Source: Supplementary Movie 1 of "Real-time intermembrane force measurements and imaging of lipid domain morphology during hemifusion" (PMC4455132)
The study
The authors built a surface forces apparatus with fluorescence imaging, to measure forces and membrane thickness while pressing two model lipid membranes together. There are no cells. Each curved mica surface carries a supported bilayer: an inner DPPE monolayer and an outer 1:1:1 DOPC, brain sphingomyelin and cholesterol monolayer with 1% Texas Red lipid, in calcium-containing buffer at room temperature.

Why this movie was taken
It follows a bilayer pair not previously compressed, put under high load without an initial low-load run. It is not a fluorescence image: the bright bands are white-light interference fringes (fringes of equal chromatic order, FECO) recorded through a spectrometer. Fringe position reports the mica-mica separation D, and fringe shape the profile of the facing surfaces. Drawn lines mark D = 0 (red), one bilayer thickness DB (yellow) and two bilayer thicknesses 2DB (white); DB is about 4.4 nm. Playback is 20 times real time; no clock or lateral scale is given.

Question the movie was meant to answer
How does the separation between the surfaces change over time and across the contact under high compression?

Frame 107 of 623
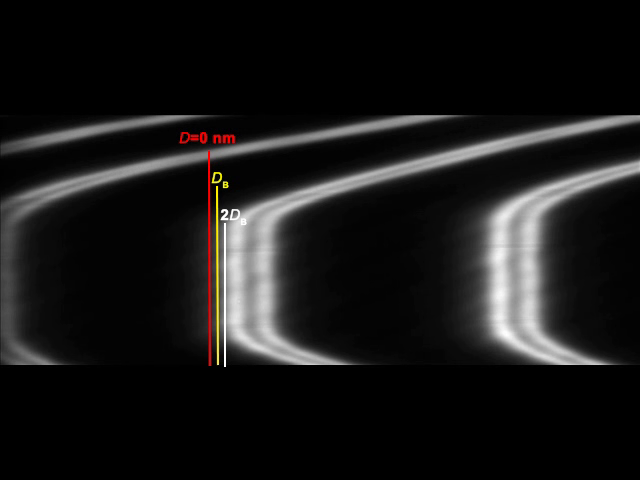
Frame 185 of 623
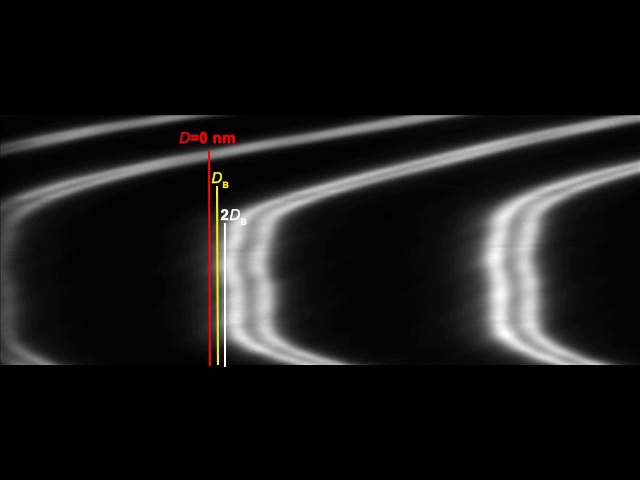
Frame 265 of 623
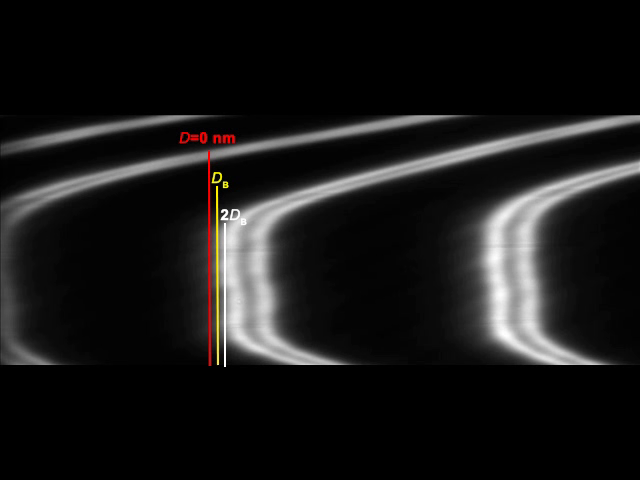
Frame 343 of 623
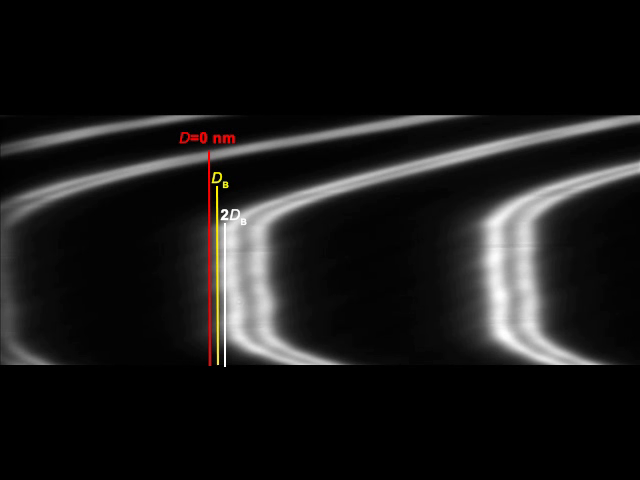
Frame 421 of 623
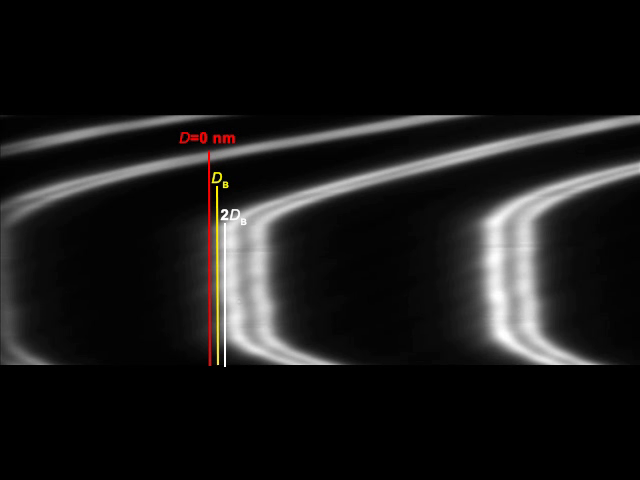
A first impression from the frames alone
Every point drops once to about the same depth, about 3 nm, with no resting level between. Seen: the first patch stops after about 3 nm of loss, the rest later reaches a nearly even plateau, and no second step follows at any converted point. This is more than one monolayer (about 2.2 nm, half of DB) and less than two (about 4.4 nm). Inference: both outer monolayers may leave together with about 1.4 nm of lipid or water remaining; or one monolayer leaves together with some hydration water; or hydrated ordered phases are replaced. The lack of a one-monolayer plateau hints at a cooperative change in both membranes, although stiff mica could smooth over small intermediate areas.

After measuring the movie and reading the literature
Pressed membranes thin slightly, then drop behind a front
When two model membranes are pressed together they first thin by somewhat under 1 nm, then a slow front lowers each measured position by about 3.4 nm with no visible long stop halfway, which fits ordinary hemifusion but does not show which lipid layers or how much water left.

What could not be settled comes first. The movie does not fix the absolute gap: changing the edge threshold from 0.3 to 0.7 moves the end level from 0.4 to 6.6 nm. The test for whether lipid or water left was run and was inconclusive. Bare DPPE contacts and other lipid lengths are not available, and the two other movies carry no fringes. So which layers left is untested.

What is seen is one contact, sampled at 25 neighbouring rows. In all 25 there is no long stop half-way down, and both fringe orders show two main levels. A front starts around frame 141 and reaches the lower edge around frame 545. The step is about 3.4 nm at every threshold tried (3.24-3.44), so the first reader's size is about right.

The single-drop wording is too strong. Loading had already taken 0.7-1.0 nm, the nucleation site sagged before falling, 7 of 25 rows had a slow final tail, and six lower rows were still sinking at the end. The whole loss is 4.0-4.3 nm, close to one bilayer. That removes most of the puzzle about 3 nm without needing extra lipid or water left behind.

The best account is compression followed by hemifusion, about 75%. The paper says this for its low-load run, with 8.7 nm, a shoulder near 7 and an end at 4.4 nm, and plots about 11 to 6.2 nm for this very run. That last figure also counts against a simple ending at one bilayer, as does a fringe-order ratio that looks partly watery under the alignment I prefer. Loss of one leaflet plus water therefore keeps about 15%.

Does the missing half-way level mean both membranes change together? Not shown. A half-depth ring up to 8 rows wide gives the same mid-depth share as a single blurred step (0.37-0.38, observed 0.34); only about 12 rows or more would be visible. Stiff mica and glue could hide a narrow terrace (inference).

The nearest work opened is the source paper itself. What is left as new is a local trace and a width limit, in one contact, without a repeat. The supplement's caption also says this run contained no dye. Interest is low.

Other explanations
1. One monolayer plus about 1.2 nm of hydration water leaves (about 15%). For: 6.2 nm end value in Supp. Fig. 5. Index test: step ratio between orders 0.813 +/- 0.005; water control 0.75-0.78 at the best row alignment (-4 to -3.5), which would predict roughly 0.90-0.94 for lipid of index 1.46 (inference), so the material looks mixed. Movie 2's early dark patch keeps much dye (about 55 against 65-80 grey levels, background about 20). Against: one row of alignment changes the control (0.69 at -5, which would fit lipid; 0.87 at -2); Movie 2 is another sample; total loss is near a bilayer.
2. Ordered phase replaced by disordered phase (about 5%). For: ordered-phase depletion in dyed contacts (Supp. Fig. 6a). Against: 3.4 nm exceeds usual phase height differences of about 1 nm or less (established knowledge). May contribute to the early sag; untested, as this run has no dye.
3. Drift, display or tracking artefact (about 2%). Against: two orders agree and rows ahead of the front stay nearly flat.
Sub-variant of the main account or rival 1: a narrow one-leaflet terrace hidden by mica and glue stiffness; not excluded.

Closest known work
PMC4455132 (source, opened) is nearest: same bilayers, same total change, compression then hemifusion. Left over: only the local trace and a width limit on any half-way terrace in this one run.
PMC8203622 (opened, passages): tight dehydrated docking before hemifusion in vesicles; there membranes thicken, and there is no load or solid support.
PMC8488952 (opened, passages): hydration forces between bilayers in an SFA; relevant to squeezed-out water; no hemifusion in the passages returned.
PMC5352705 (not opened): review of hemifusion in synaptic vesicles.
Helm et al., Science 1989, cited in the supplement: not accessible, not read.

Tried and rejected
Absolute D from the fringe's left edge: my earlier 'ends at DB' holds in 18 of 18 rows only at threshold 0.5, 9 of 18 at 0.6 and 0 of 18 at 0.3, 0.4 or 0.7; withdrawn as evidence.
Refractive index from two orders: first control failed; repeated with a working water control but too sensitive to row alignment.
Valley tracker: locked to pixels, unused. Left-order rows above about 242 are contaminated by the 2DB label.
Dye as leaflet counter: different sample, unknown offset.
Duration: roughly 6.5-7 min inferred from Movie 2's length; 3.5 h run, so later thinning is outside the movie.

